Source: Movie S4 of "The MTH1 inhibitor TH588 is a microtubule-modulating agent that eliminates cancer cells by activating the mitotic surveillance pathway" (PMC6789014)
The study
TH588 was developed as an inhibitor of the enzyme MTH1 and is toxic to many cancer cell lines, but how it acts is disputed. The authors use a CRISPR screen, fixed-cell staining and live imaging in H460 human lung cancer cells to look for its mechanism.

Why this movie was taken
To look at microtubules in a living cell around the time of drug addition. An H460 cell expresses EB1-GFP (green), which labels growing microtubule plus ends. The same cell is filmed before and after 4 µM TH588 is added; a companion movie uses DMSO (solvent control). Airyscan confocal microscope, 2 s between images; total duration and the length of the gap around drug addition are not stated. The file opens with a text card. Scale bar 10 µm.

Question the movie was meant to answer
Does the behaviour of the EB1-GFP signal differ before and after TH588 is added, and if so, how?

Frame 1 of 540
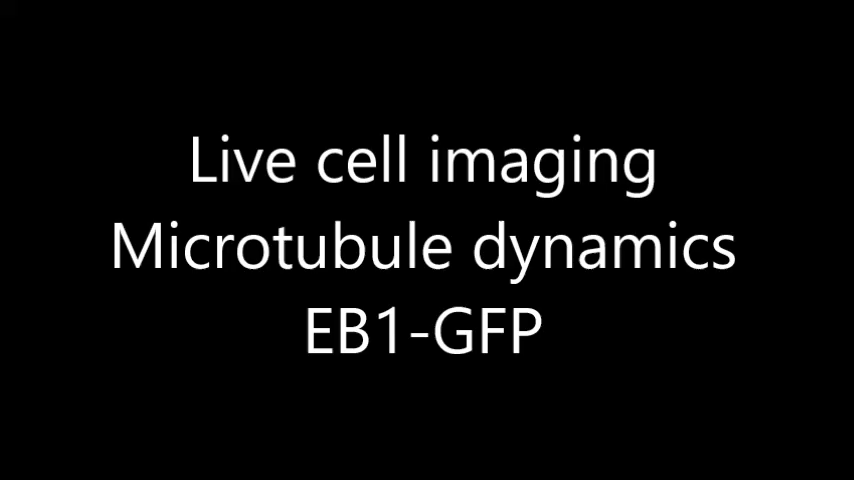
An H460 lung cancer cell keeps its microtubule network in constant turnover. Each microtubule is a hollow polymer of αβ-tubulin whose plus end adds GTP-tubulin as it grows, then switches abruptly to shrinkage when its stabilising cap is lost. EB1 recognises the nucleotide state of recently added tubulin, and its binding sites disappear within seconds as the lattice matures. In other interphase cells EB1-GFP therefore forms short comets that track growing ends, usually outward from the centrosome at some tenths of a micrometre per second (about 0.7 µm/s in U2OS cells, PMC8657032), and vanish when growth stops. At 2 s per image, such a comet would advance from a few tenths of a micrometre to more than a micrometre between images.

The experiment asks whether 4 µM TH588 alters that growth in the same cell. If the drug blocked tubulin assembly, comets should shorten, slow or disappear, leaving EB1-GFP diffuse in the cytoplasm; if it acted only through MTH1, which clears oxidised nucleotides, I would expect little immediate effect on them. Because EB1 leaves ends that stop growing, comet loss alone would not distinguish paused microtubules from depolymerised ones.

The cell's state is still unknown: this frame is a title card naming microtubule dynamics and EB1-GFP, so the untreated baseline has yet to be seen.

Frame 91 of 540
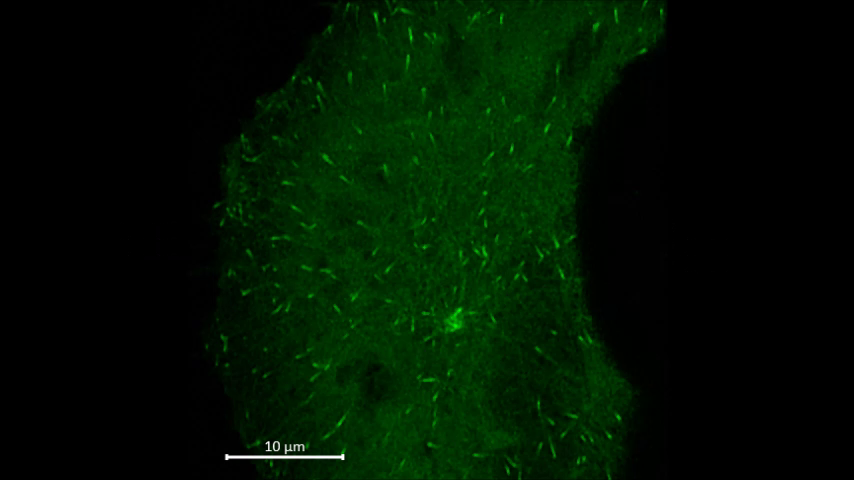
The H460 cell is growing many microtubules at once, and EB1-GFP sits on well over a hundred separate plus ends as comets mostly about 0.8–1.2 µm long. Comet length reflects growth speed multiplied by how long new lattice keeps its EB1-binding state, so such elongated comets imply brisk tubulin addition; a single image cannot give the speed itself.

The brightest focus, with short comets splayed around it, is probably the centrosome, where γ-tubulin complexes would be nucleating new microtubules. Comets fill the cytoplasm out to both cell margins, many of them aligned roughly along lines from this focus, as expected of a radial interphase array. The cell is spread flat with no spindle, which also fits interphase. The dimmer haze between comets is probably mainly soluble EB1-GFP exchanging with the ends.

This is presumably the untreated baseline, though nothing in the image states the treatment. It is the reference against which comet number, length and centrosomal output can be judged.

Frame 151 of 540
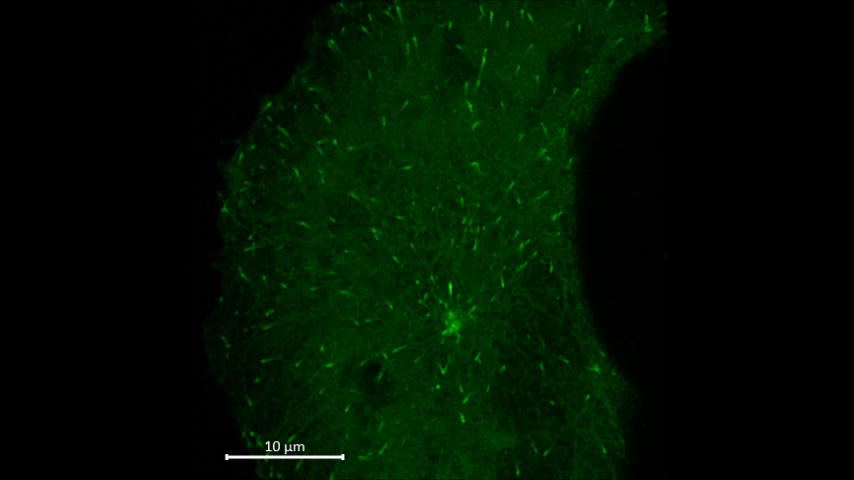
The microtubule array is holding a dynamic steady state: individual ends keep growing and being replaced while the population stays much the same. Followed from image to image, EB1-GFP comets advance at about 0.5 µm/s, and more than four in five of those that can be followed move away from the bright focus. Their density and typical length of about 1 µm vary without a trend. New growth and rescue must therefore roughly balance the loss of growing ends to pause or catastrophe, with enough free tubulin to sustain assembly.

The focus stays in place while the short comets around it change position, and in the current frame they radiate from it on several sides. Outward growth from a fixed point strengthens its identification as a centrosome that keeps nucleating microtubules, although some of its persistent signal may be EB1 anchored there, as known from other cells. Comets also still reach the cell margins, whose outline barely shifts.

Nothing here suggests impaired assembly, so this is probably still the untreated baseline.

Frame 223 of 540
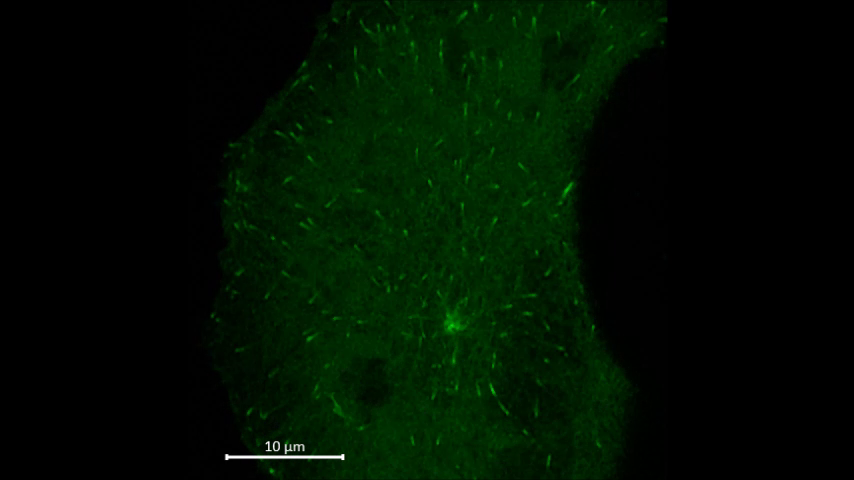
The microtubules keep assembling, but slightly fewer growing ends are visible by the end of this interval. EB1-GFP comets become roughly a tenth sparser in the last moments, mainly in the cytoplasm between the centrosome and the margins. Those that remain are still elongated, mostly about 1 µm with a few longer curved streaks, they advance at about the same 0.5 µm/s as before, and they still reach both cell edges. Tubulin addition at these ends therefore does not look blocked.

The centrosome stays in place, with changing comets radiating from it throughout, so nucleation there probably continues. The overall signal also dims by about a tenth, so photobleaching could push weak comets below detection; a real fall in growing ends, through fewer rescues or more pausing, cannot be excluded.

An EB1-poor patch some 8 µm from the centrosome enlarges gradually, probably a vesicle or other organelle shifting into the focal plane and excluding cytosol. With no abrupt change in comets or cell shape, I see no sign that drug has been added yet.

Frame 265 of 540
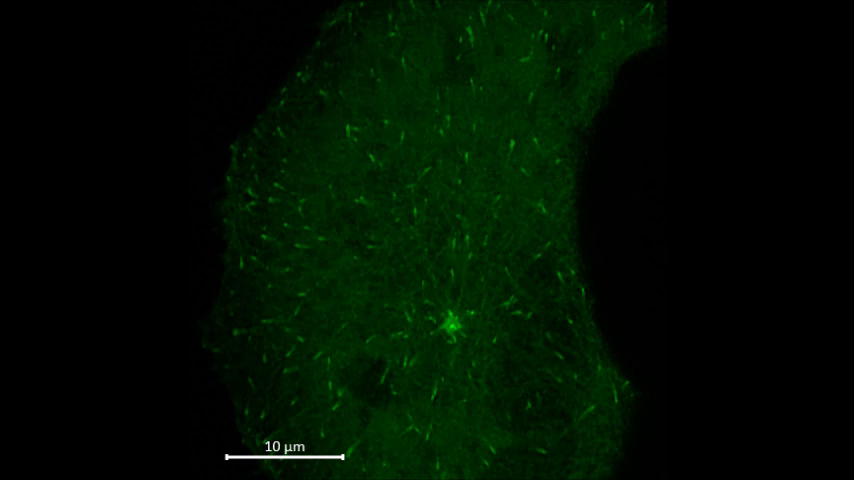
The microtubules remain in steady-state turnover. The slight thinning of the previous interval lasts into the first few seconds of this one and then reverses, and EB1-GFP comets are again plentiful between the centrosome and both margins, so the dip was probably ordinary fluctuation rather than a lasting loss of growing ends. Most comets remain elongated and still advance at about 0.5 µm/s, so tubulin addition is as brisk as before.

The centrosome holds its position while the comets around it keep changing, consistent with continued nucleation. They look somewhat shorter and more tightly clustered there in the current frame, but the arrangement varies this much from moment to moment.

Early in the interval, several comets lie in line along one curved path a few micrometres from the centrosome, bordering a dimmer region, and then that row disperses. Probably several plus ends were growing along a shared bundle or an existing microtubule. Other comets run along or over the edge of the EB1-poor patch, so it does not prevent growth nearby.

I still see no response attributable to TH588.

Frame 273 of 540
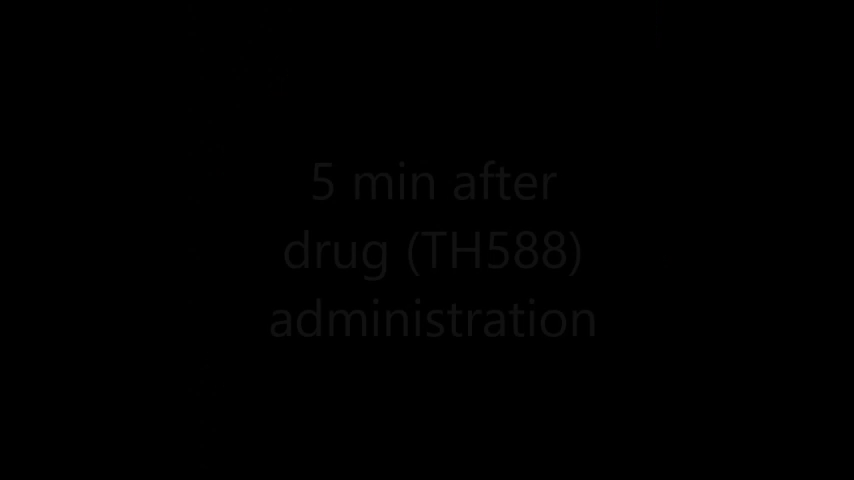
The H460 cell now passes from its untreated state into drug exposure: the card reads "5 min after drug (TH588) administration", so everything seen so far was very probably the baseline my earlier notes assumed. The last images of the cell still show dense, elongated EB1-GFP comets and an active centrosome, with no further change before the break.

The cell's response during those five minutes is not shown, so its onset cannot be timed. The delay is nevertheless informative. EB1 comets renew within seconds, and in other cells small molecules that bind tubulin alter them within minutes, so a direct effect on assembly could already be well developed when filming resumes. Harm through MTH1 would probably need longer, because oxidised nucleotides must accumulate and enter DNA. An early comet change would therefore favour a more direct action on microtubules, though it would not prove tubulin binding, and the DMSO companion is needed to exclude handling or focus effects.

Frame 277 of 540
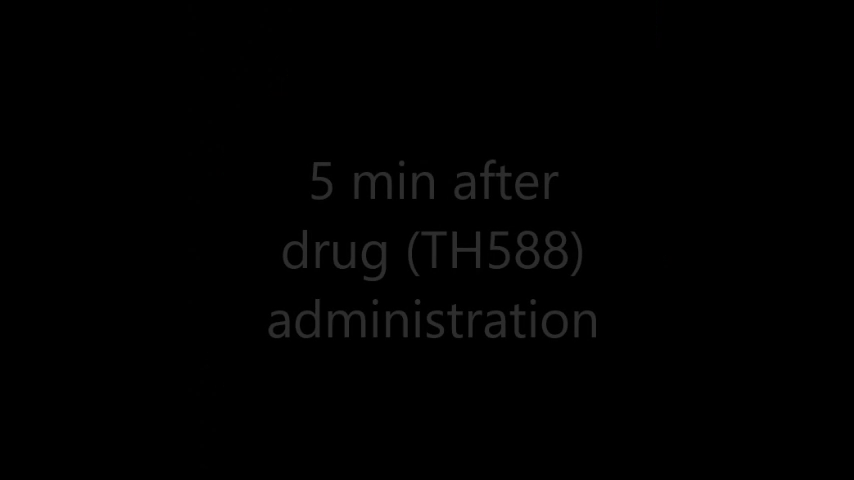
The cell is out of view throughout this interval, so its microtubules' response to TH588 remains unknown: only the same "5 min after drug (TH588) administration" card is present, and it adds no biological evidence. The darkness belongs to the card and must not be read as loss of EB1-GFP from plus ends.

When the cell returns, the pattern of any change will matter more than brightness alone. Fewer and shorter comets against a retained diffuse cytoplasmic signal would mean that plus ends had stopped or slowed their growth while EB1-GFP itself persisted. A uniform dimming of comets and cytoplasm together would point instead to bleaching or a focus shift. Comets lost from the cytoplasm but kept around the centrosome would suggest that nucleation continues while the new microtubules fail to elongate far.

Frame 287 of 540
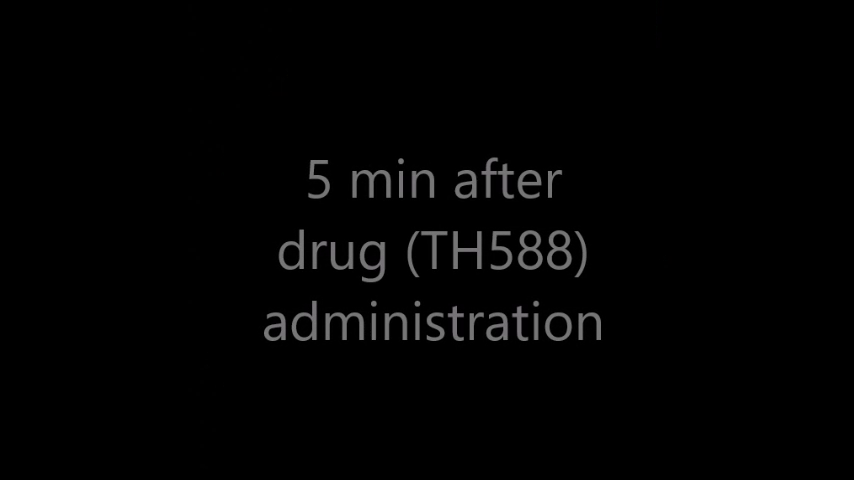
The H460 cell is still out of view, so this interval says nothing about how its microtubules respond to TH588; only the "5 min after drug (TH588) administration" card is present. The card's duration is editing time and adds nothing to the stated five minutes of exposure.

The untreated cell remains the only evidence so far: plentiful EB1-GFP comets about 1 µm long, advancing at about 0.5 µm/s and reaching both margins, and a centrosome with constantly changing comets around it. That baseline also fluctuated, with a brief thinning that recovered, so a drug effect would have to exceed such variation and persist across successive images to be convincing. Because filming resumes after the response may have begun, the first post-drug images may show an already altered state, not the transition into it.

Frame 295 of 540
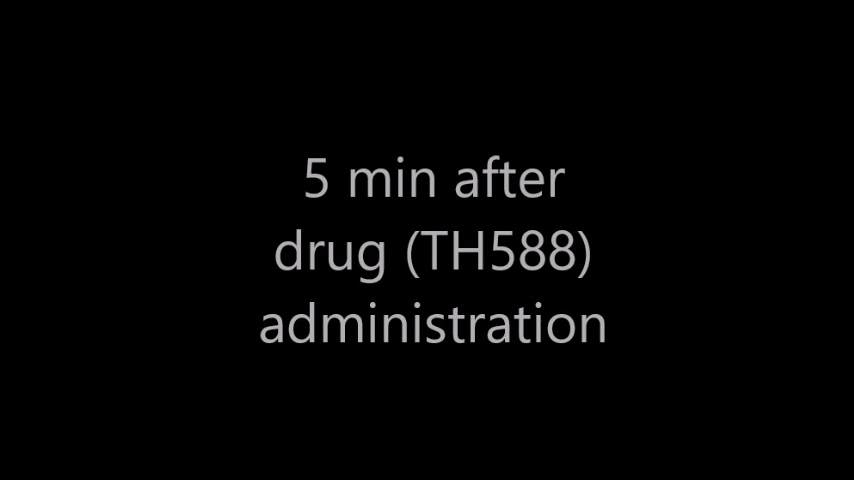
The H460 cell remains out of view behind the same "5 min after drug (TH588) administration" card, so nothing new can be said about its microtubules, and the effect of TH588 on EB1-GFP comets is still unobserved. The untreated array of plentiful, elongated comets around an active centrosome remains the only reference for judging the cell when it returns.

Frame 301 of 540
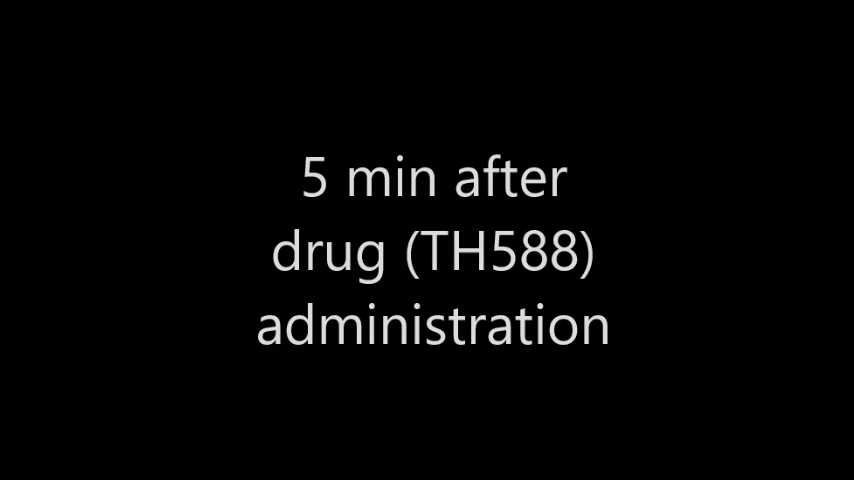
The H460 cell is still hidden behind the "5 min after drug (TH588) administration" card, so this interval adds no evidence about its microtubules, and whether TH588 changes EB1-GFP comets remains open. The untreated array, with plentiful elongated comets reaching both margins and an active centrosome, is still the only state of this cell that has been observed.

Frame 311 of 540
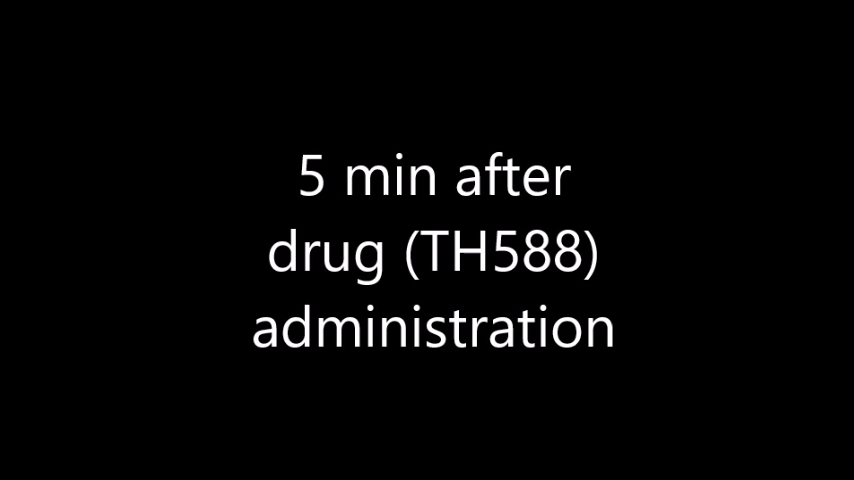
The H460 cell is still out of view behind the "5 min after drug (TH588) administration" card, so its microtubules cannot be assessed and the effect of TH588 on EB1-GFP comets remains unobserved. Nothing in this interval strengthens or weakens the earlier reading: the untreated array, with plentiful elongated comets and an active centrosome, is still the only state of this cell on record.

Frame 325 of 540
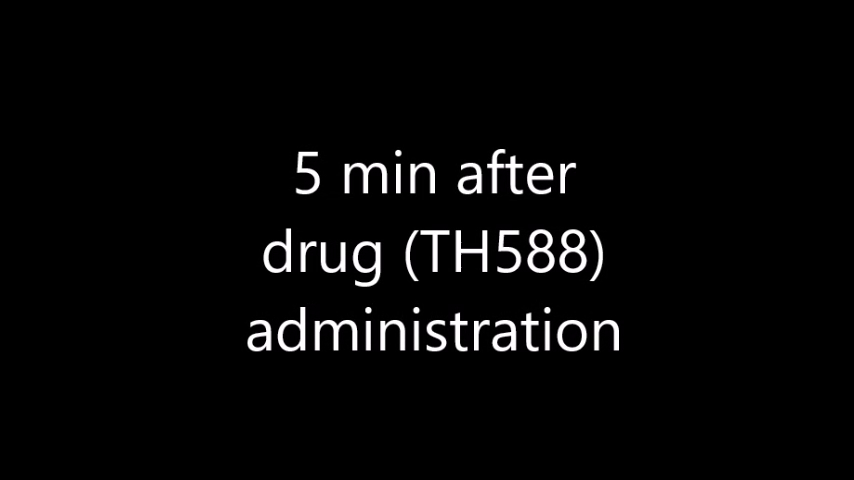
The H460 cell remains out of view behind the "5 min after drug (TH588) administration" card, so this interval shows nothing of its microtubules, and the effect of TH588 on EB1-GFP comets is still unobserved. The comparison continues to rest on the untreated array alone, with its plentiful elongated comets reaching both margins and its active centrosome.

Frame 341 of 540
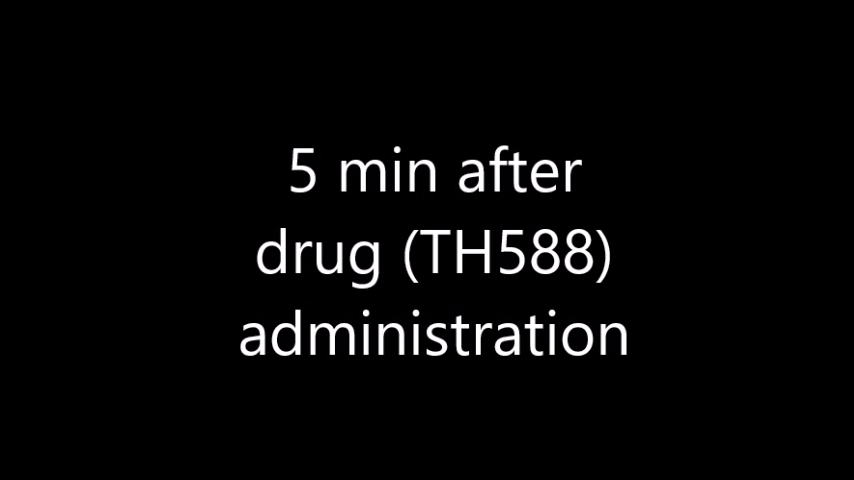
The H460 cell is still out of view behind the "5 min after drug (TH588) administration" card, so its microtubules cannot be assessed, and the effect of TH588 on EB1-GFP comets remains unobserved. The untreated array, with plentiful elongated comets reaching both margins around an active centrosome, is still the only state of this cell on record, and nothing here strengthens or weakens any account of how the drug acts.

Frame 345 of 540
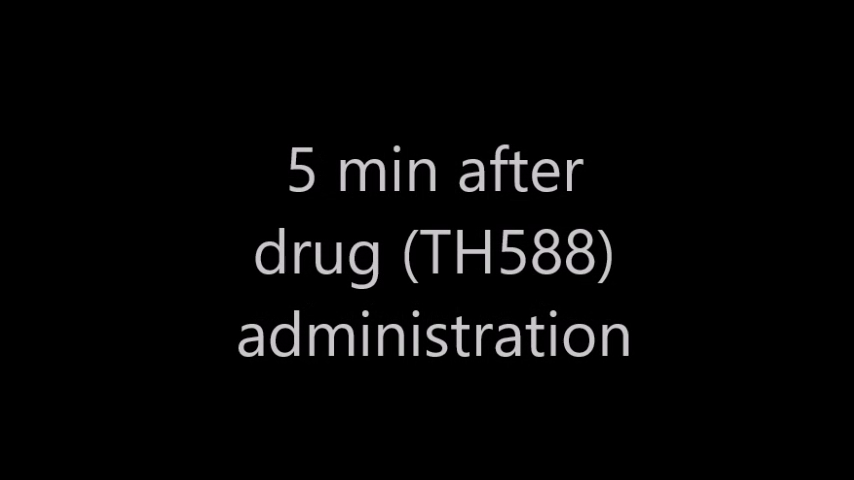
The H460 cell is still out of view, so its microtubules under TH588 remain unobserved. Only the "5 min after drug (TH588) administration" card is present, and it is now starting to fade, so the treated cell will probably appear soon. If the cell comes in through the same kind of fade, EB1-GFP may look dim in its first images for editing reasons alone. Plus-end growth should therefore be judged by the number, length and movement of comets relative to the diffuse cytoplasmic signal, and against the untreated array of plentiful comets about 1 µm long that advanced at about 0.5 µm/s.

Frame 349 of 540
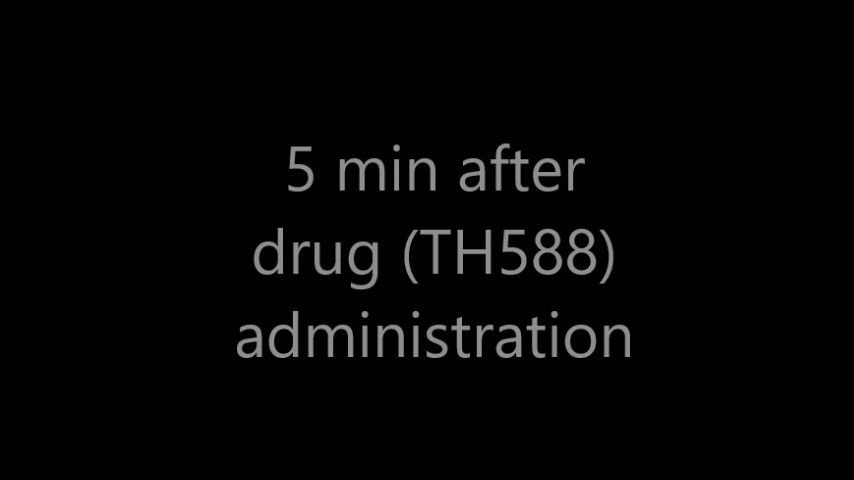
The H460 cell has not yet returned to view, so its microtubules under TH588 are still unobserved; the "5 min after drug (TH588) administration" card is only fading further, and no EB1-GFP signal shows through it. The fade says nothing about plus-end growth, and the untreated array, with plentiful elongated comets reaching both margins around an active centrosome, remains the only state of this cell on record.

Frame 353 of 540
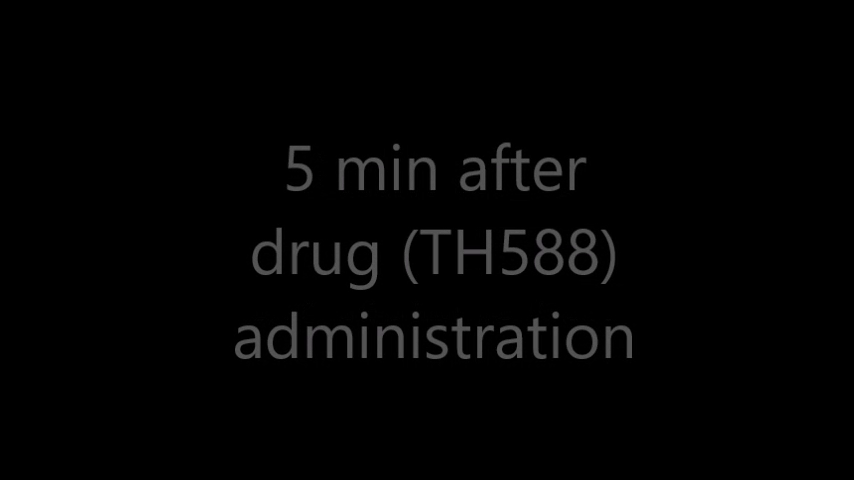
The H460 cell is still out of view, so whether its microtubules have changed after five minutes in TH588 remains unobserved. The "5 min after drug (TH588) administration" card keeps fading with no EB1-GFP signal showing through it, and this darkening is an editing transition, not a loss of EB1 from plus ends. The untreated array, with plentiful elongated comets reaching both margins around an active centrosome, is still the only state of this cell on record, and nothing here favours either a direct action on tubulin assembly or a slower route through MTH1.

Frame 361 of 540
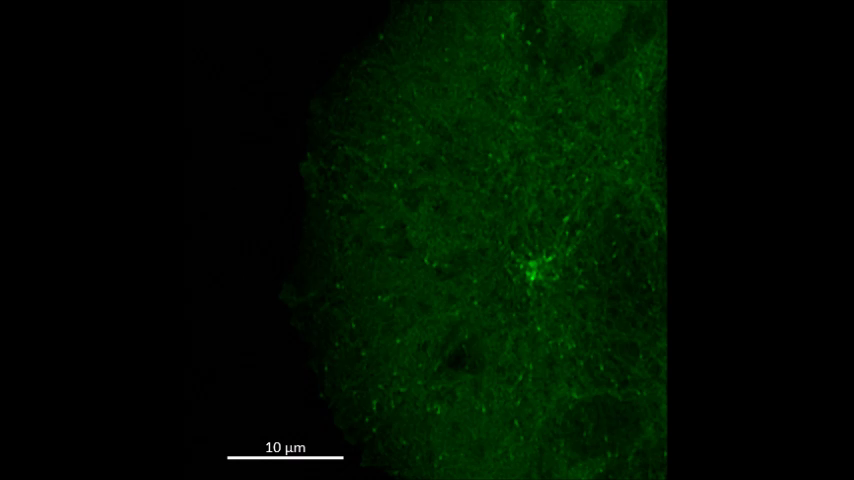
After about five minutes in TH588, the H460 cell's growing plus ends carry much less EB1-GFP. The comets of about 1 µm seen in the baseline have mostly given way to dots or stubs, roughly 0.5 µm long and about a third weaker relative to the cytoplasm, while the diffuse cytoplasmic signal is at least as bright as before the break. Bleaching or dimming therefore cannot explain the change, and the dots are as narrow as the earlier comets, which argues against defocus. Slower tubulin addition or a smaller EB1-binding cap is the likelier reading.

The centrosome remains the brightest focus, with short projections splayed around it, so nucleation probably continues while fewer ends elongate briskly through the cytoplasm. Dots still reach the outer margin, so growth is weakened rather than abolished. The imaged area has shifted by about 8 µm over the cell, leaving its concave edge out of view. Faint fibrous texture suggests that many microtubules persist, though EB1-GFP is a poor lattice marker.

Such an early change favours a fairly direct action on microtubules over slow nucleotide damage through MTH1. One image cannot show whether these dots move.

